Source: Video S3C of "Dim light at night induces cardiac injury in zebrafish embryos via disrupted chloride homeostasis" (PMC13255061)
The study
The authors keep zebrafish embryos under dim white light (2.25 lux) for 6 h of each night, from 6 h post-fertilization for 72 h, and examine the heart and circulation. They also test drugs acting on different pathways.

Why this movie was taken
It belongs to a set of three: an untreated control, a light-exposed fish, and a light-exposed fish given bumetanide (5 nM, examined after 24 h), a loop diuretic that targets the Na-K-2Cl cotransporter. This is most likely the bumetanide fish. The line is Tg(gata1:DsRed), in which red blood cells are red. Single panel, red fluorescence only. The methods describe live, unanesthetized fish held in 1% low-melting agarose and filmed on a fluorescence microscope for at least 5 s. Frame interval and scale are not stated.

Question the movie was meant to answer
How do red blood cells move through the heart and vessels in this fish?

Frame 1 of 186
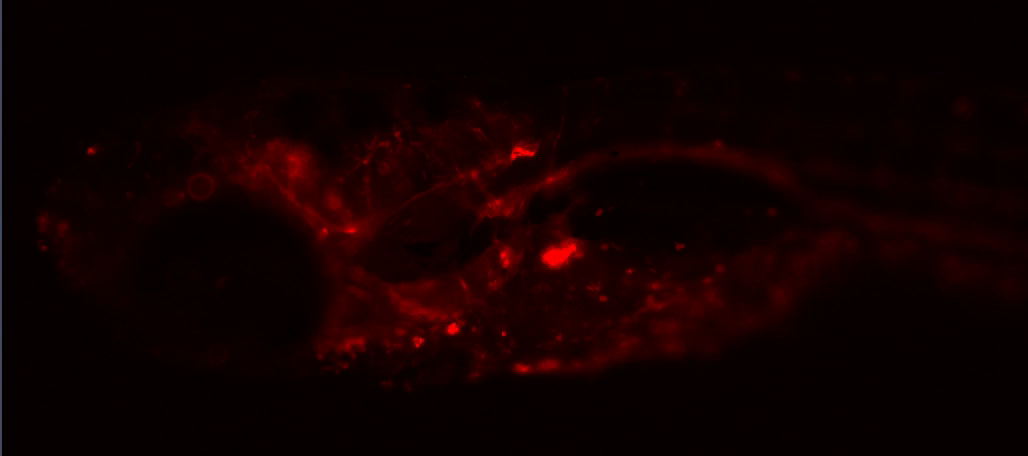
Gata1 drives DsRed in this larva's red blood cells, so the signal tracks blood, though some of it may be tissue autofluorescence. The fish's two-chambered heart lies in the throat, below and behind the eye. Venous blood enters the atrium, passes through a valve into the ventricle, and is ejected through the outflow tract to the gill arches, head and dorsal aorta, then returns by the cardinal veins. Each beat should therefore brighten one chamber as the other empties.

Bumetanide blocks Na-K-2Cl cotransport, which moves salt, and water with it, across epithelia and also sets cell volume. If this is the treated fish, the test is probably whether altering fluid and ion balance changes the circulation after night light.

Red cells appear to occupy the heart region now: a broad diffuse patch lies beneath the dark ear capsule. A band arches over the dark, probably inflated swim bladder and continues into the trunk, fitting the axial vessels, and finer branches run through the hindbrain. Blood thus seems to reach head and trunk. The compact bright spots near the heart and over the yolk or gut could be pooled red cells or autofluorescent tissue. One frame cannot show beating or flow; spots that stay fixed while the heart region flickers would not be circulating blood.

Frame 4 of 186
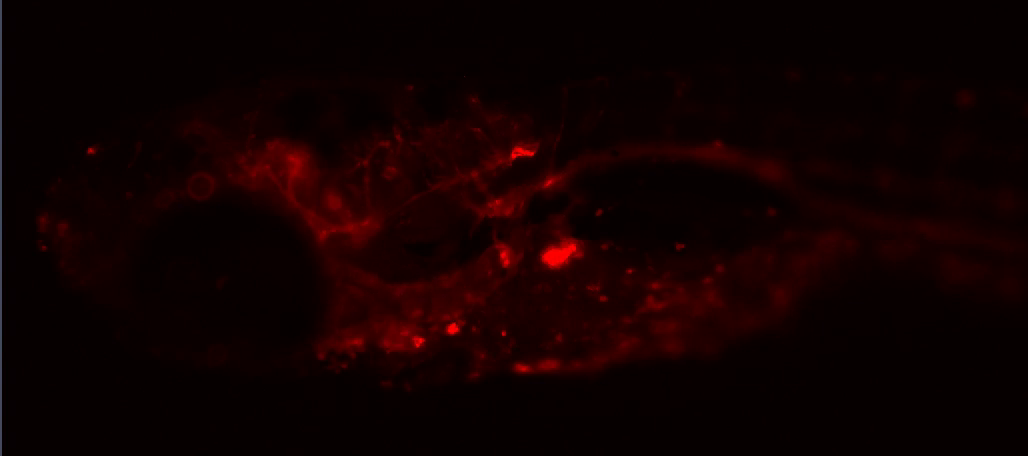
The heart is beating and passing blood from one chamber to the next. Red cells first spread across the space beneath the ear, then gather by frame 2 into a compact mass in its lower part. By frame 4 that mass has gone, and diffuse signal has appeared just below and ahead of it, around the small bright spots. This order fits atrial contraction filling the ventricle, since the larval atrium lies above the ventricle. The chamber names are inferred, as no walls or valve are visible, and one transfer gives no heart rate.

Red cells probably also move through the vessel between eye and ear, where bright points shift and fade into a duller stretch. A short streak behind the presumed atrium vanishes after frame 1, perhaps cells in the venous inflow.

The brightest spots near the heart and in front of the swim bladder stay fixed, so they are more likely autofluorescent tissue or stationary cells than flowing blood.

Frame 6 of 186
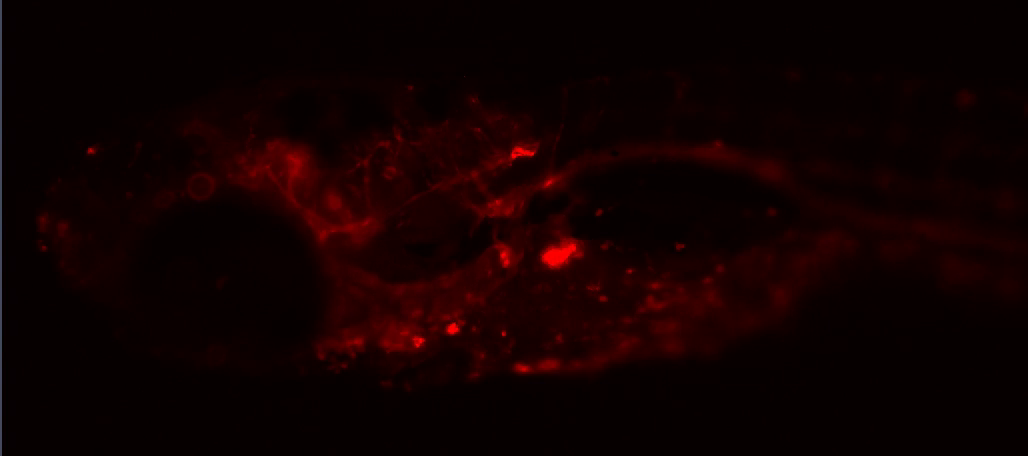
The presumed ventricle is still seen full, but nothing new about the heart can be read here, because frames 5 and 6 repeat the exposure shown at frame 4. The unchanged DsRed signal around the small bright spots is therefore one observation of a filled ventricle, and it does not show that the chamber is holding its blood, narrowing or pausing. The atrium has not been seen to refill, so the beat interval remains unknown.

This matters for reading the circulation: the heart is sampled only about once every two frames, and a fast event such as valve opening or the start of ejection can fall between exposures.

The head vessels and the band over the swim bladder look the same throughout for the same reason. Their stillness says nothing about whether blood in them is moving.

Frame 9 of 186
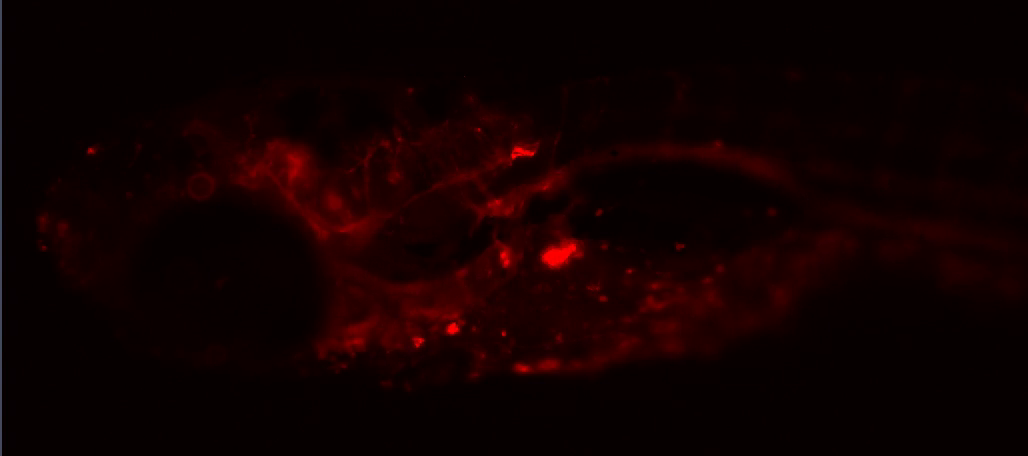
The presumed ventricle ejects its red cells while the atrium above begins to refill, completing the exchange that began with the earlier transfer. DsRed signal around the small bright spots dims only slightly by frame 7, then drops sharply by frame 8, leaving those spots standing out against darker tissue. In the same step a streaked band of red cells gathers in the lower atrium, just above them; frame 9 repeats this exposure. This opposite filling of neighbouring regions fits two chambers beating in alternation, with the valve between them probably closed during ejection.

The ejected blood seems to move forward: a band of red cells appears just ahead of the ventricle, toward the gill arches, probably in the outflow tract, and cells in the vessel between eye and ear smear into a continuous line, as expected if they speed up during systole.

The atrial band is still thinner and dimmer than the mass seen in frame 2, so the atrium is only partly reloaded and one beat is not yet complete.

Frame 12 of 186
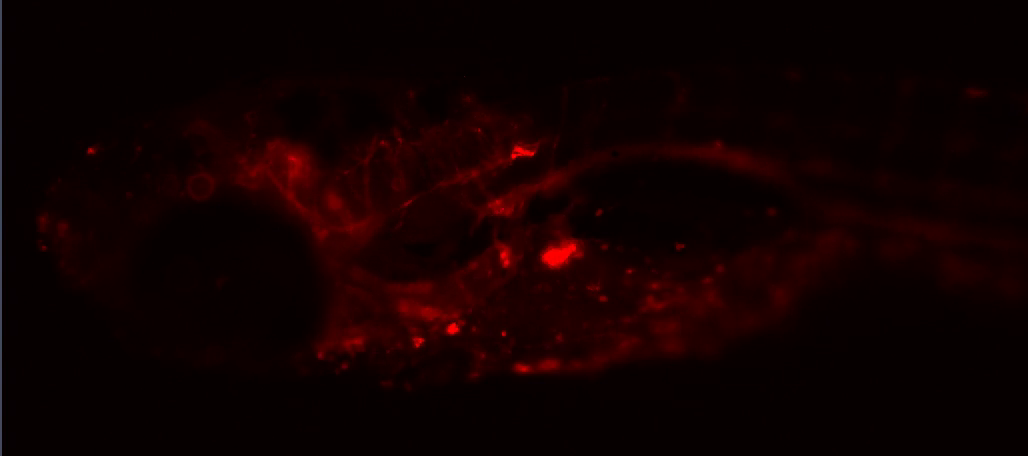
The atrium keeps filling while the ventricle stays nearly empty of red cells, so the heart is in the slow, collecting part of its cycle. The streaked band of DsRed cells in the lower atrium thickens into a compact mass by frame 10 and brightens further by frame 12, probably as venous blood accumulates behind a closed valve. The mass resembles the one that emptied after frame 3, yet it has still not emptied, so the beat lasts more than eight frames.

Flow ahead of the heart seems to slow after ejection. The smeared line of red cells between eye and ear shortens to a streak and fades, and the blurred gill-arch signal breaks into separate patches. Short streaks along the upper edge of the ear are probably individual cells in small vessels, moving slowly enough to resolve. High in the trunk, a red cell that had been drifting dorsally now sharpens and starts tailward, probably leaving an intersegmental vessel for the dorsal longitudinal vessel along the back.

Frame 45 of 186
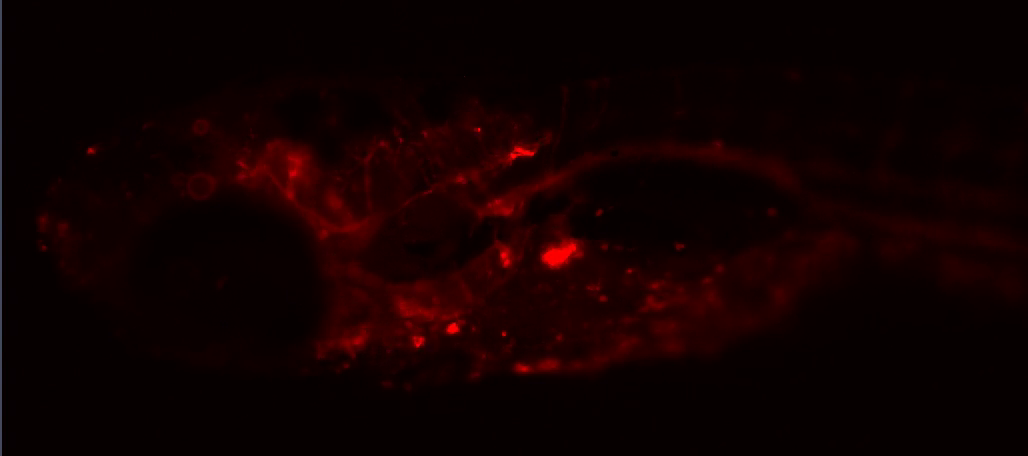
The heart keeps a regular, alternating beat, and the atrium has come back to the same loaded state as in frame 12. Over the latest cycle, the atrial mass of red cells is full at frame 35. By frame 37 it is emptying and DsRed signal surrounds the small bright spots, where it stays through 40–41 and is largely gone by 42, as the atrium refills through 45. This repeats frames 2–12, giving about 11 frames per beat and about three beats since the first ejection in frame 8.

The ventricle is seen full in two successive exposures before it empties, so its contraction follows atrial contraction after a delay, though sampling is too coarse to time it. If the 186 frames span at least 5 s of real time, the rate is at most about 200 beats per minute.

Blood reaches the trunk and returns. Patches of red cells move tailward in the upper axial band, probably the dorsal aorta, and headward in the lower band and over the swim bladder, probably the cardinal vein. A round red cell behind the eye drops from the vessel between eye and ear at 33–35, then turns tailward under the ear by 44–45; it is a passing cell, not a pulse. The cell high in the trunk travels tailward out of view by about 28.

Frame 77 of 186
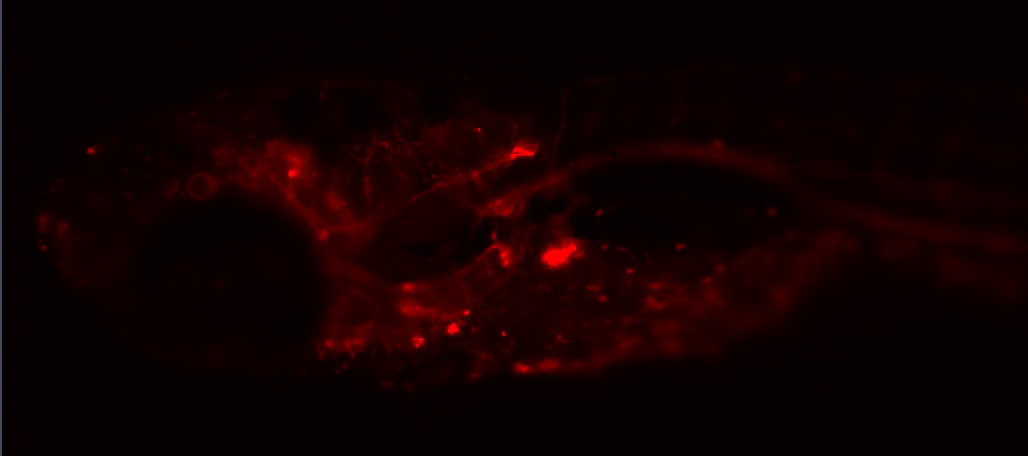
The heart holds the same rhythm, with no sign of slowing or skipped beats in the sampled cycle. The atrium is loaded at frame 67, is passing red cells into the presumed ventricle at 69 and is empty by 71, when the ventricle is fullest; by 75–77 the atrium is loading again. The emptying completed by 71 falls three beats after the one by frame 37, which keeps the period near 11 frames. Frames 73–74 catch ejection part-way: some red cells remain in the ventricle while others arc forward toward the gill arches, and a thin band already enters the atrium from behind.

Individual red cells can now be tracked. Two move tailward along the underside of the ear in nearly equal steps through both atrial and ventricular filling. This steady motion away from the head suggests a vein draining toward the cardinal veins, probably the primary head sinus, a major embryonic head vein (PMC13078597), with the heart's pulses largely damped. Another cell climbs behind the eye. In the trunk, a patch of red cells moves tailward in the presumed aorta from 67 while another drifts headward in the vein below it, in steps less than half as long.

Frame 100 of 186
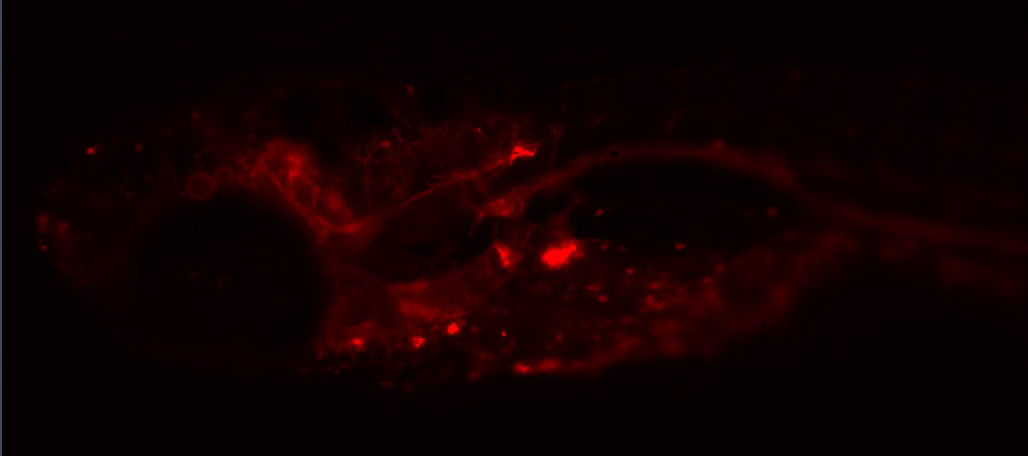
The heart still beats at the same pace and in the same order, with no visible sign of slowing or failing. Red cells leave the atrium between frames 90 and 92, occupy the presumed ventricle through 96, and by 97 have largely left it as the atrium reloads, staying loaded through 100. Emptying comes two beats after that of frames 69–71, again about 11 frames per beat.

A dense clump of red cells ahead of the heart moves tailward, toward the ventricle, from 86 to 94, before and during ventricular filling, and is then drawn out at 97 as the ventricle ejects. Its approach to the heart argues against a simple outflow bolus. It may be returning through a vein under the head, or sitting in an outflow vessel that shifts with the beat; the movie does not decide. A curved streak just behind the atrium at 94–97 could be venous inflow, since it coincides with atrial reloading.

In smaller vessels, a cell below the ear still moves tailward, and another along the ear's upper edge does so in similar steps before, during and after ejection. Neither shows a pulse, as expected of veins.

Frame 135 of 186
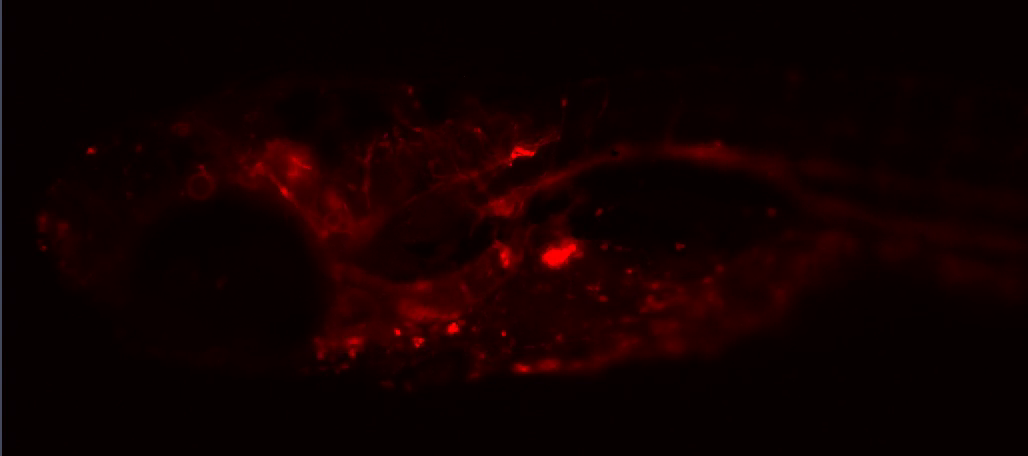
The heart still moves blood alternately through its two chambers, with no sign of failing, though the beat may be slightly longer. The atrium is loaded at frames 124–125, narrows at 126–127 as the first red cells enter the ventricle, and is empty by 128. Red cells fill the presumed ventricle through 129 and have largely left by 131 as the atrium starts refilling, which continues to 135. This emptying comes about 36 frames after the one at 90–92, or roughly 12 per beat against 11 before; the difference is close to sampling error, so I would not call it slowing.

Between eye and ear, red cells climb away from the heart over the eye. They are distinct at 127–129, smear into a line at 131–132, and resolve again by 134, further along. Faster motion at ejection in this beat, with flow away from the heart, fits an artery, but one beat cannot establish pulsatile flow.

A sharply focused red cell crosses the heart region from the front, below the atrium at 124, to the atrium's rear by 131. It advances tailward at each exposure while the chambers fill and empty, and another appears further forward at 134–135. They are probably cells in a superficial vein draining to the heart's inlet.

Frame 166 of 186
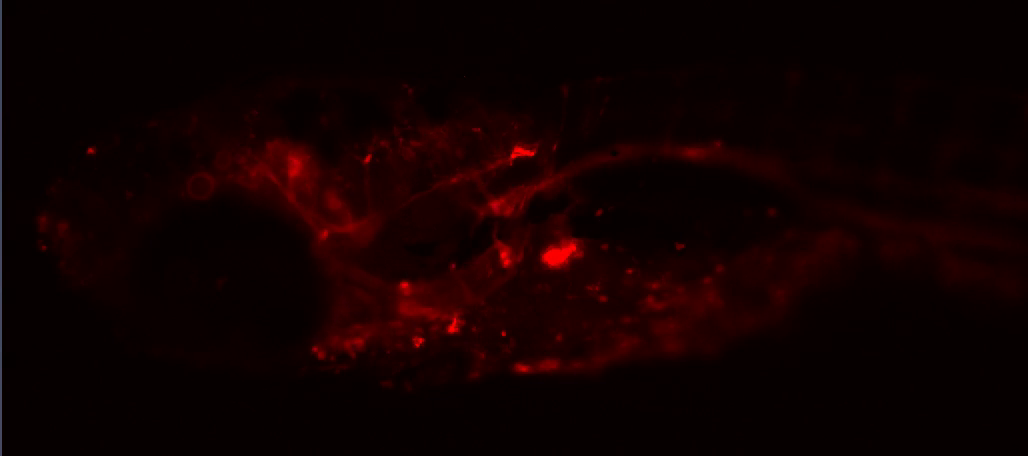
The heart keeps its paired filling and emptying, and the longer cycle suggested at frame 135 has not developed into slowing. Red cells are loaded in the atrium at frames 155–156, fill the presumed ventricle at 158–159 and have largely left it by 161–162, while the atrium reloads through 166. Emptying near 157 comes about 30 frames after the last one I noted, probably three beats. Taken with the earlier sampled cycles, that fits about 14 beats since the first transfer, or still roughly 11 frames each.

Small vessels show directed drainage. A red cell moves tailward along the ear's upper edge, turns at a junction near 159–161, and stretches into a branch leading down to the larger vessel behind the ear, probably a vein feeding the cardinal system. Below the ear, another cell advances tailward through every cardiac phase, supporting damped venous flow there. A third climbs toward the dorsal hindbrain. None visibly stalls for long or reverses, but this alone says nothing about bumetanide.

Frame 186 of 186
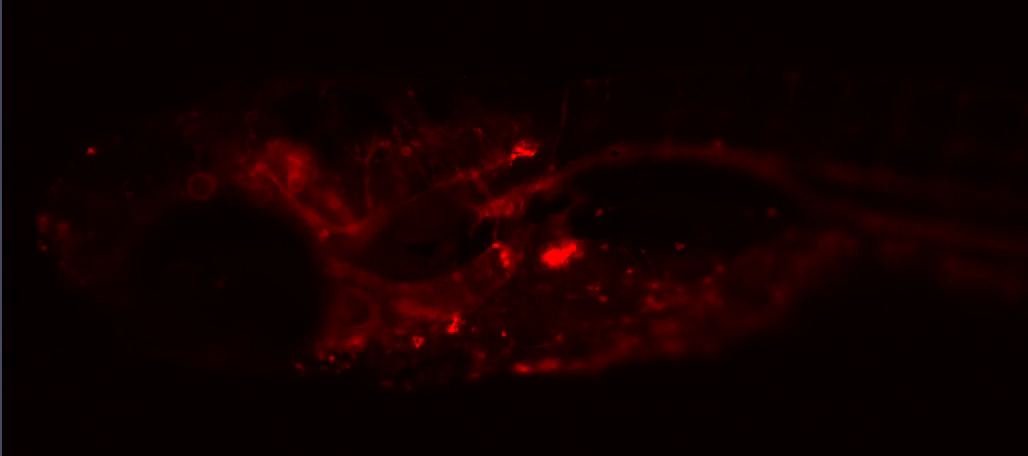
The heart ends the movie with the rhythm it has kept throughout. Red cells remain mostly in the atrium to frame 179, fill the presumed ventricle by 180–181, and largely leave it by 184–185 as the atrium reloads. Emptying near 180 comes about two beats after the one near 157, keeping the average at 11 frames. During this ejection a curved vessel behind the eye stands out, clearest in 186, probably a gill-arch artery filling with blurred, fast-moving cells.

Small-vessel flow stays slow but directed. One red cell moves tailward through the hindbrain, slowing at 171–177 and then moving on. Another creeps in a branch behind the ear for several frames, then appears to merge into the larger vessel by 186, suggesting slow drainage rather than blockage.

The bright cell just above the atrium in 166 has not vanished: it continues tailward under the ear through 175 and 182, passing outside the heart through two beats. It is a red cell in the presumed head vein.

The trunk still carries red cells both ways, tailward in the upper axial band and headward in the lower. Circulation is sustained here, but judging rescue by bumetanide requires the companion fish.

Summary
Gata1-driven DsRed marks red cells as the larval heart pumps them from atrium to ventricle, then toward the gill arches, head and trunk. No walls or valves are visible, so the chamber names rest on position and filling order. The atrium first empties after frame 3. The ventricle fills by frame 4 and ejects by frame 8, while the atrium reloads until the next quick transfer. The same sequence recurs around frames 35–45, 67–77, 90–100, 124–135, 155–166 and 179–186. The two chambers brighten alternately to the end, with 16 beats between the first emptying and that at 180, or 11 frames each. About half the frames repeat the previous exposure, so each beat is seen only five or six times. The suspected slowing near 127 did not persist.

Blood completes the circuit. In the trunk, red cells move tailward in the upper axial band, probably the dorsal aorta, and headward in the lower band and over the swim bladder, probably the cardinal vein, in steps about half as long. In the head, cells climb away from the heart between eye and ear (126–138), while cells below the ear and along its upper edge move tailward through every phase (56–94, 150–182).

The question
The movie answers this largely. Red cells pass repeatedly from atrium to ventricle and onward, most clearly in frames 2–9, 35–45 and 179–186, with no sustained pause. Trunk blood flows out and back in opposite directions, and small head veins drain slowly and steadily tailward. Tracked cells slowed at times, but none visibly reversed or stayed blocked.

Without a frame interval or scale, I cannot give heart rate or cell speed; 5 s or more of real time would cap the rate near 200 beats per minute. Output and hematocrit are also unmeasured. The fish's treatment is inferred. Of the two companion movies, one shows similarly free flow and a beat of about 9–10 frames; the other shows red cells pooled in a large, mostly stationary mass beside the yolk and a beat of about 30 frames. This fish resembles the first. That would fit rescue if the pooled fish is the untreated light-exposed one, but no label confirms this, playback speeds are unknown, and one fish per group proves nothing.

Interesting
1. Single beats appear uneven, with intervals of 8–13 frames around a stable mean. This is not evidence of arrhythmia: counted in distinct exposures the intervals are four to six, close to sampling error. Confidence that rhythm is regular is moderate. Timestamped high-speed imaging of both chamber walls, compared across the three groups, would test it.

2. Neighbouring vessels differ in direction and pace: the presumed aorta runs tailward about twice as far per exposure as the cardinal vein runs headward, and the vessels around the ear are slower and steady. Confidence in direction is high, in vessel identity moderate. Any pulse is unresolved at five exposures per beat; the faster climb between eye and ear near 131 was not clear across beats. An endothelial reporter with faster per-vessel velocity traces would show pulsatility and whether night light changes it.

3. Bright spots near the heart and in front of the swim bladder persist throughout. They could be autofluorescent tissue or stationary red cells, the latter suggesting local stasis despite good pumping. I favour autofluorescence, at moderate confidence, because the free-flowing companion has a similar fixed bright patch in front of its swim bladder. DsRed-negative siblings, spectral imaging and an endothelial reporter would distinguish them.

